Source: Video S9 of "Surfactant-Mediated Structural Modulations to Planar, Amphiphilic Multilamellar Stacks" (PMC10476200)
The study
The authors mix the bilayer-forming phospholipid POPC with one of two zwitterionic, micelle-forming surfactants (DDAPS or O-Lyso-PC), dry the mixtures as films on solid supports, and study how the molecules organise when hydrated by water vapour, using X-ray diffraction, optical microscopy and atomic force microscopy. There are no cells; everything is synthetic.

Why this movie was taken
It belongs to a set of nine in which dried films of different composition are instead put in direct contact with liquid water. This one should be POPC:O-Lyso-PC at a 1:4 molar ratio, the most surfactant-rich O-Lyso-PC film in the set. Single-panel brightfield, 20X air objective, with no fluorescent dye, so grey levels show optical contrast only. The white bar is a scale bar, but its length is not stated in the text available. Frame interval and total time are not given, and many frames are repeats.

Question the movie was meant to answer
What happens to the dried lipid–surfactant film when liquid water reaches it?

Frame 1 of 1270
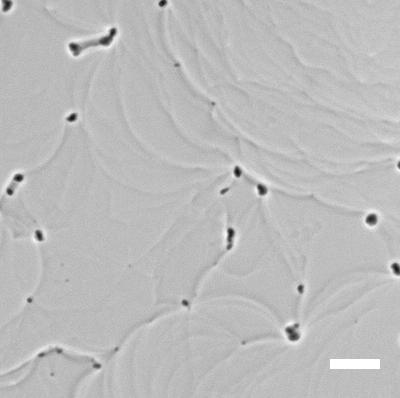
The system is a dried film of two phosphocholine lipids that share a headgroup but pack differently. POPC has two chains and a roughly cylindrical shape, so it forms flat bilayers. O-Lyso-PC has one chain, which makes it cone-shaped and favours strongly curved micelles in excess water. With little water, such mixtures can still stack as layers, because there is not enough solvent around the headgroups to let micelles separate. Liquid water removes that limit: it can swell the headgroup layers, and lyso-lipid can leave as micelles, perhaps carrying POPC with it. At about four lyso-lipids per POPC, the experiment asks whether bilayers survive as swollen tubes or vesicles, or whether the film disperses.

For now the film looks intact and probably still dry, since no water front, swelling edge or tubule is visible. Faint curved, nested lines cross smooth areas and probably mark steps in film thickness left as the solvent receded. Many lines meet or bend at compact dense spots, some paired or clustered, as if the drying edge had been pinned there. The spots could be thicker lipid deposits, but trapped air or holes would also scatter light, and brightfield cannot separate these. Their response to water may help decide.

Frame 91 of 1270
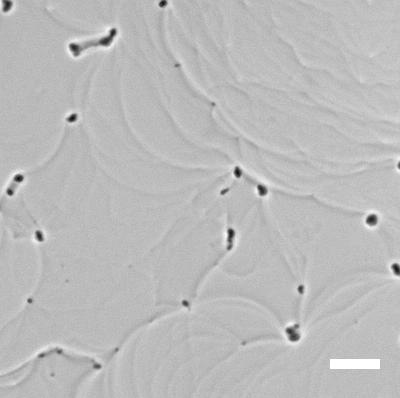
The film has not visibly responded, so liquid water has probably not reached this area yet. The thickness steps keep their courses and the dense spots keep their shapes, spacing and contrast; nothing swells, rounds up, sprouts or dissolves.

This gives a baseline: over this interval the lipid layers hold the relief left by drying, without visible spreading or smoothing of the step edges. With little water between the headgroups, the lipids probably move too slowly as stacked layers to relax that relief, although many frames are repeats and the real time elapsed may be short. The stillness does not settle whether the spots are lipid deposits, trapped air or holes, since all three could sit unchanged in a dry film.

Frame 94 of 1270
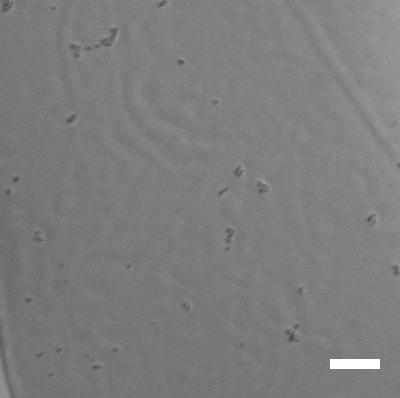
Liquid water has probably just reached the film. Within three frames the whole field dims and nearly all the fine thickness steps disappear, although real time could have been cut here. Water is much closer to lipid in refractive index than air is, so immersion alone would hide most of this relief. Rapid swelling or softening of the outer lipid layers could also smooth it, and a focus shift may contribute. The fading therefore does not show that the lipid has dissolved.

The dense spots stay in place but lose their solid dark cores and become faint, grainy clumps, and the elongated deposit now looks broken along its length. This weakens the trapped-air idea, since bubbles should still scatter strongly in water, and favours thick lipid deposits that are wetted but still attached. Broad curved bands now cross the field. Most do not lie on the old steps, although one nested set bends the same way as the steps near it, so they probably mark uneven swelling, or lipid-laden liquid, more than surviving relief. Two long smooth boundaries, new at opposite sides, may be water or swelling fronts. No tubes or vesicles are visible yet.

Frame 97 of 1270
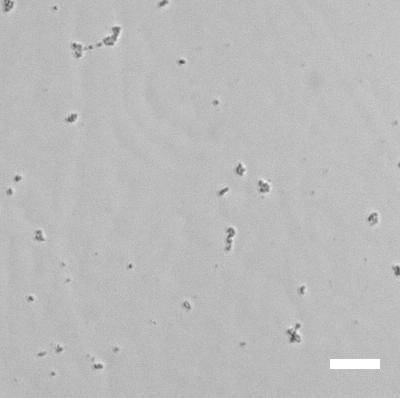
Water now probably covers this whole area, and the bands left by wetting are already weakening. Brightness has recovered, so the dimming was probably a passing lighting effect of the arriving liquid. One long boundary has gone. The other persists as a faint line slightly farther out, at roughly a third of its earlier contrast, which suits a passing liquid or swelling front that leaves a fading gradient.

The curved bands hold their places but are now barely detectable by eye. At four lyso-lipids per POPC, the lipid there may be swelling flat or leaving as mixed micelles, which are far too small to see here. Index matching or refocusing could also hide bands, so dissolution is not yet shown.

The clumps stay attached, with nearly the same outlines and grains. They look sharper and darker again, so part of their earlier fading was focus or lighting rather than wetting. Several small specks at old film junctions never became grainy and are almost as dark as before wetting, so the residues are probably of more than one kind: thick, slowly hydrating lipid, and perhaps insoluble particles. No tubes or vesicles grow from them.

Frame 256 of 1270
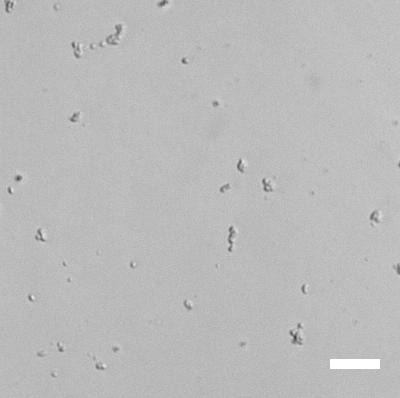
The wetted film is still relaxing, slowly and in place. The faint bands keep their positions but fade gradually, to roughly half their early contrast by about frame 130 and to less than a fifth by frame 256. Index matching by water should act at once, so this slow tail suggests that something is still moving: layers swelling toward an even thickness, or released lipid spreading out as micelles. A gradual focus change over the same interval could add to the fading.

The clumps survive with nearly the same outlines and grains, neither eroding nor sprouting tubes or vesicles. Most become clearer, dark on one side and bright on the other, and lose about a fifth of their dark contrast, while the small compact specks among them lose none. Water entering the clumps would bring their refractive index closer to water and do this. Focus or tilted light would also affect transparent clumps more than opaque specks, so uptake is only probable. Most clumps also appear to shift slightly one way, by unequal amounts, while the specks stay put. That is not one support drifting with everything on it, and the one-sided shading could itself produce part of the shift.

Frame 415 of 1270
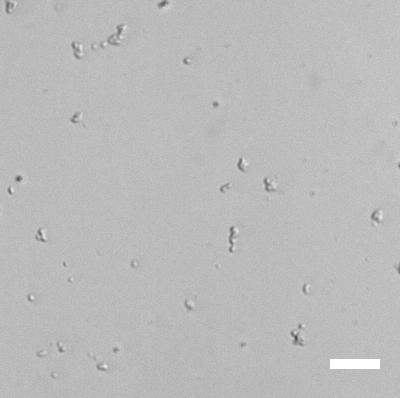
The wetted film shows no further clear reorganisation: the clumps keep their outlines, grains and spacing, with no tubes, vesicles or steady shrinkage, and no relief returns between them. The last trace of the bands sinks to near the detection limit, so whatever the thin film did, swelling flat or dispersing, its visible response has now run down.

Most clumps appear to creep a little farther in the same direction, by unequal amounts, while a few dark specks stay put and keep their dark cores. One drifting support would carry them equally, so small local movements or changing shading under tilted light are better explanations. The specks may be opaque particles, or lie at another height. One small spot has changed from mostly dark to half dark, half bright and others look slightly softer, which could mean slow water uptake but also fits a gradual focus change.

Lyso-lipid-rich material in ample water should disperse, and POPC-rich remnants often swell into vesicles or tubes in other work. In the 1:1 O-Lyso-PC film of this same series, vesicle-like bodies fill the field soon after wetting, so such structures would be seen here if they formed. The clumps do neither, so they are either very slowly hydrating lipid or not lipid.

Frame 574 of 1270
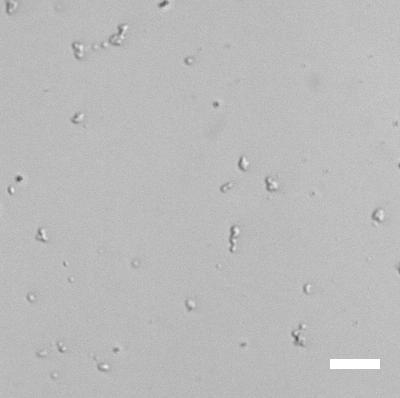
The hydrated system is still stalled: no lipid reorganisation is visible, and the clumps keep their lobes, spacing and approximate size. No tubes or vesicles grow from them, and no relief returns between them, so the film's visible response to water still belongs to the period soon after wetting.

The clumps do keep losing dark contrast slowly, and several small round spots show paler centres inside fainter rims, while the compact specks stay as dark as before. Lipid taking up water could do this as its refractive index approaches that of water, but swelling should also enlarge it, and no clear enlargement is seen. A slow focus change remains possible, because transparent clumps respond to focus more than opaque specks. The small apparent shifts of the clumps continue in the same unequal way.

If the clumps were accessible lyso-lipid, micelles leaving their surfaces should gradually erode them, unless the surrounding water were already loaded with lipid. The absence of erosion argues against that. Slow, selective clearing leaves thick, slowly hydrating lipid as a fair candidate for the clumps, and insoluble particles for the specks. A short real interval would weaken both arguments.

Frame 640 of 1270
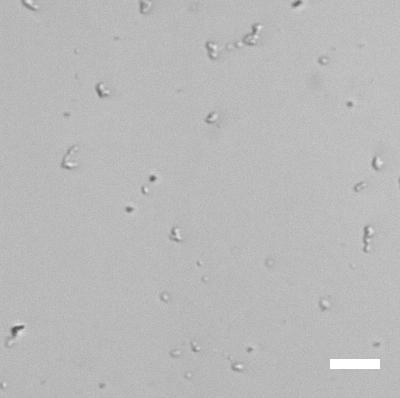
The lipid system is still stalled. The one large change, between frames 637 and 640, is almost certainly the stage moving to a neighbouring area: clumps and dark specks alike jump sideways by the same third of a field width with their outlines and spacing kept, whereas flowing water would carry loose aggregates unequally. Before the jump, nothing swells, sprouts or erodes.

The newly exposed area shows the same end state, scattered irregular clumps on a featureless background, without tubes or vesicles. The loss of film relief is therefore probably not confined to the first area, which fits dispersal of lyso-lipid-rich film into mixed micelles. However, this area's dry state was not seen, and a thin, evenly swollen layer would look the same.

The dark specks belong to the sample, since they travel with the clumps, while a couple of faint smudges stay put and so lie in the optics. Lying among the clumps yet clearing much less, the specks are probably a different, denser material, though they remain unidentified.

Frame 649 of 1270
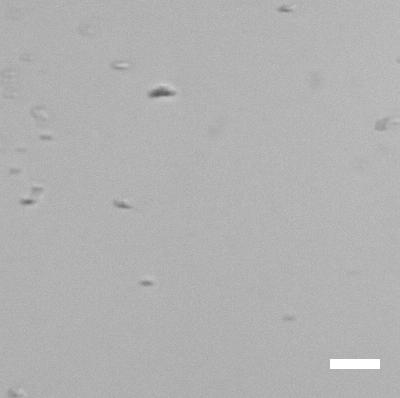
The hydrated film shows no new reorganisation; the stage is travelling quickly over more of the sample. Between frames 643 and 645, one group of clumps crosses most of the field with its spacing kept, so these clumps are probably still held on the support, while the two faint smudges remain fixed and so belong to the optics.

By frame 649 nearly everything is drawn out along the direction of travel. These are clumps smeared by motion during exposure, not lipid tubes growing.

The areas passed differ in how many clumps they hold, but all lack film relief, tubes and recognisable vesicles. At one point small bodies lie along a curved chain, perhaps residue left where a drying edge paused. The end state thus looks widespread, which fits lyso-lipid-rich film dispersing as mixed micelles and leaving sparse, resistant residue. An evenly swollen layer would still be invisible, and fine structures could be lost while the stage moves.

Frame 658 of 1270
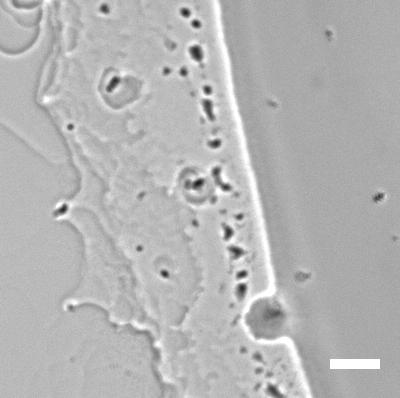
The survey has probably reached the edge of the liquid, where hydrated and unflooded film meet. By frame 657 a sharp bright boundary separates the featureless area, with its sparse clumps, from a strip that still carries wrinkles, rings and solid dark spots. The boundary bulges into the strip around one clump, as a wetting line does when capillarity draws water around an obstacle. It was reached by stage travel and looks unchanged in frame 658, so no advance of water is shown.

The contrast supports water as the cause of the lost relief, though whether lipid there dispersed or became index-matched remains open. The dark cores inside the strip suit dry or barely wetted deposits seen against air.

The strip's far margin is scalloped, with cusps ending on small bodies. Probably this is lipid softened by vapour or a thin water layer, with its edge pinned at those points; drying alone could also have left it. No tubes or clear vesicles are visible.

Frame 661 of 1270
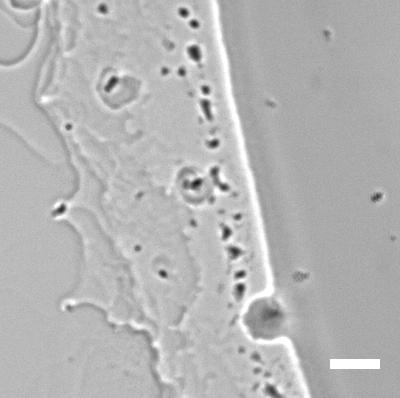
The system is still moving in one place: beyond the strip's scalloped margin, a rounded, nested contour is pushing outward. Its lower edge advances by about a quarter of the scale bar while the neighbouring deposits only share a slight sideways drift, so this is not stage motion. A long faint line on the same side keeps its contrast and its course; like the strip's own margin it is dark outside and bright inside, so it is probably the edge of a thinner layer reaching out from the strip. Mobile fluid is probably redistributing there, either a thin water layer spreading or draining, or softened lyso-lipid-rich material flowing with it. Brightfield shows where the optical thickness changes but not which of these carries it.

The strip itself holds. Its cusps stay anchored at the small bodies, its rings and solid deposits keep their shapes, and the bright boundary with its bulge keeps its distance from them. Both margins therefore look pinned over this short interval, with no visible invasion or retreat. No tubes or vesicles form.

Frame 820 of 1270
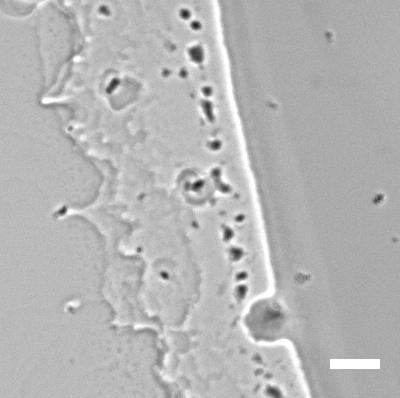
The strip is losing ground from its scalloped margin, so the pinning there was brief. A thinner outer layer goes first: its edge sweeps inward and merges with the margin by about frame 703, while the rounded contour beyond it swells, collapses near frame 685 and later re-forms. The margin then follows, its bays deepening by about 0.4 of the scale bar, mostly between frames 685 and 715. The lower bay's neck thins and parts from its anchoring body at about frames 775–793, leaving it stranded on a faint thread. The two upper anchors hold.

The rings and dark deposits inside keep their places, so the strip is not sliding as a sheet. A softened, hydrated layer pulling off the support and draining into the thicker strip would give this order; invasion by liquid or loss of lyso-lipid could also do it. In this series' 1:3 O-Lyso-PC film, the far margin also retreats toward the bright water edge. One small deposit at the retreating margin loses its solid dark core, while those farther in stay dark.

Fine grains appear behind the margin from about frame 715, dim near 790 and return by 820 while the strip stays equally sharp. Tiny droplets gaining and losing water on a lipid residue could do this, a guess. The bright boundary does not advance, and no tubes or clear vesicles form.

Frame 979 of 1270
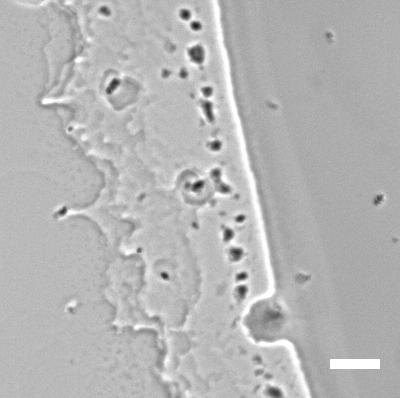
The strip's retreat has slowed to a creep, and only its thinnest margins are still being lost. The thin flap at its upper end draws in by a little over a tenth of the scale bar and its outline becomes more irregular, while the lower lobe's outer edge fades and recedes slightly. Both anchored points hold, and the inner folds, rings and bright boundary barely change.

Fast loss followed by near-arrest would fit lyso-lipid leaving quickly from accessible edges, until the remaining film is richer in POPC or the nearby liquid is loaded with lipid. A contact line that has settled on its pinning residues would stall the same way, and these frames cannot separate the two.

The rounded contour beyond the flap withdraws, so some fluid there probably still moves. Deposits inside keep solid dark cores, suggesting that wetting has not reached them. The fine grains in the lost area become more distinct overall, strengthening to about frame 865, dipping near 895 and recovering by 979. They brighten and fade in several places together, while the strip keeps its sharpness, as small droplets or hydrated residue would if local humidity varied. None becomes a tube or clear vesicle.

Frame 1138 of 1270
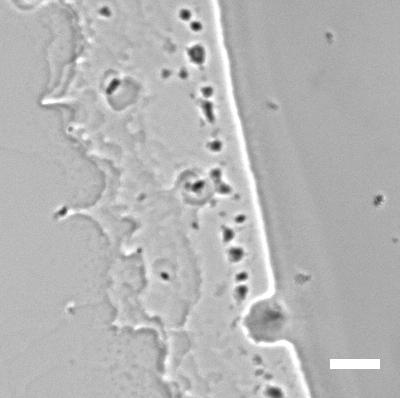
The strip is now close to arrest. Only its thinnest outer margins still draw back, by a few hundredths of the scale bar at the upper flap and lower lobe, while both anchors, the inner folds and rings, and the bright boundary hold. The deposits inside keep solid dark cores, so wetting still has not visibly spread through the strip.

The area already lost is not equally still. The fine grains there are strongest at about frames 1030–1060, then fade together between about 1105 and 1120, while the strip stays almost equally sharp. Loss of water from small droplets or residue could do this, though a slight optical change is not excluded. Faint curved contours shift, a rounded one at the top is more complete, and the faint thread between the stranded body and the lobe becomes more distinct. The contours probably mark gentle thickness steps in a thin liquid or lipid-laden layer, and the residue may still pin fluid after the strip has left it.

Continued rearrangement outside a nearly fixed edge suggests that fluid mobility alone is not limiting the retreat. Pinning, POPC enrichment or lipid-laden liquid all remain possible. No tubes or clear vesicles appear.

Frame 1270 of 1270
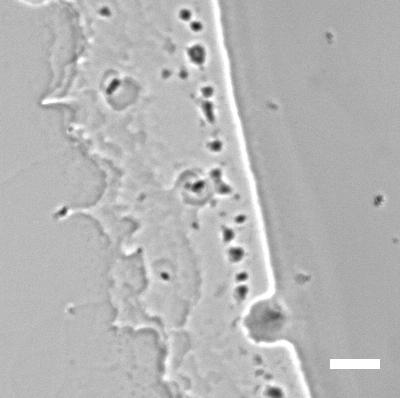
The strip has all but stopped responding, and the movie ends with film still standing. Only its thin upper flap visibly draws in further, by a few hundredths of the scale bar. Both anchors, the folds, the rings and the bright boundary hold, and the deposits keep solid dark cores, so full wetting has not visibly spread inward.

Fluid outside the edge still moves: the rounded contour near the flap pulls back, and faint contours in the lost area shift or fade, while the line at the stranded body persists. A thin liquid or lipid-laden layer is probably still levelling or draining around a pinned edge.

Across the movie, then, liquid water erased the film's visible relief almost at once and left sparse resistant clumps, with no clear tubes or vesicles. Lyso-lipid-rich film dispersing into mixed micelles explains this well, but brightfield cannot exclude an index-matched swollen layer. The strip's stall could reflect pinning, POPC enrichment, lipid-loaded liquid or simply too little water.

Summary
POPC favours flat bilayers, while single-chain O-Lyso-PC favours strongly curved micelles in excess water. Dried together, they formed a film whose thickness steps stayed unchanged through frame 91. Liquid water probably arrived between frames 91 and 94, and the dry relief vanished at once. New faint bands, mostly not on the old steps, then faded gradually, losing more than four-fifths of their contrast by frame 256. Lyso-lipid probably carried POPC away in mixed micelles, although an evenly swollen, index-matched layer would look the same. Resistant clumps kept their shapes but slowly cleared until the stage travelled, mainly from frame 637.

By frame 658 the view had reached a strip of surviving film beside a bright boundary, probably the water's edge. A thin outer layer withdrew first, then the strip's outer margin retreated mainly during frames 685–715, parted from one anchoring residue at about frames 775–793, and nearly stopped by frame 1270. Fluid outside kept moving and fine grains there strengthened and faded, while the folds, rings and dark-cored deposits inside held. Pinning, POPC enrichment, lipid-loaded liquid or too little water could explain the arrest. Real durations are unknown.

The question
The movie answers partly. When water reaches this film, its visible layered relief disappears almost at once and no recognisable tubes or vesicles form. Vesicle-like bodies are plain in the 1:1 O-Lyso-PC movie of the same series, so large ones would have been seen. This fits a surfactant-rich mixture dispersing into micelles. The slow fading of the bands (frames 97–256) suggests that swelling or spreading lipid continued after immersion, although focus may have drifted too. On the far side of the water's edge the strip keeps its relief (frames 658–1270), which supports immersion as the cause. However, film is also lost there from the margin away from the water, probably by a softened layer draining or pulling back, so a smooth area alone does not prove flooding. Brightfield cannot see micelles, small vesicles or a uniform swollen layer, so the final phase is unproven. The composition itself also rests on file order.

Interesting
First, two kinds of residue survive wetting. Irregular clumps lose about a quarter of their dark contrast by frame 622 without eroding, while compact specks among them lose almost none. The difference is measured; its cause is uncertain. The clumps may be slowly hydrating lipid and the specks insoluble particles, or transparent clumps may simply respond more to focus. Raman mapping, a focus series and a lipid-free dried solvent control would test this.

Second, the strip's edge retreats in scallops anchored on residues, then stalls while nearby fluid still moves (frames 661–1270). The 1:3 film of the series also retreats toward the water's edge. Retreat and anchoring are clear; the cause of the stall is not. Separate fluorescent labels on each lipid would show whether POPC is left behind, and adding fresh water would test lipid-loaded liquid.

Third, fine grains appear behind the retreating edge and rise and fall together: weak near frame 790, strongest near 1030–1060, faded by 1120. The strip stays almost equally sharp, so focus alone is unlikely. They could be droplets taking up and losing water on a lipid residue, a guess. Controlled humidity steps would show whether they follow water.

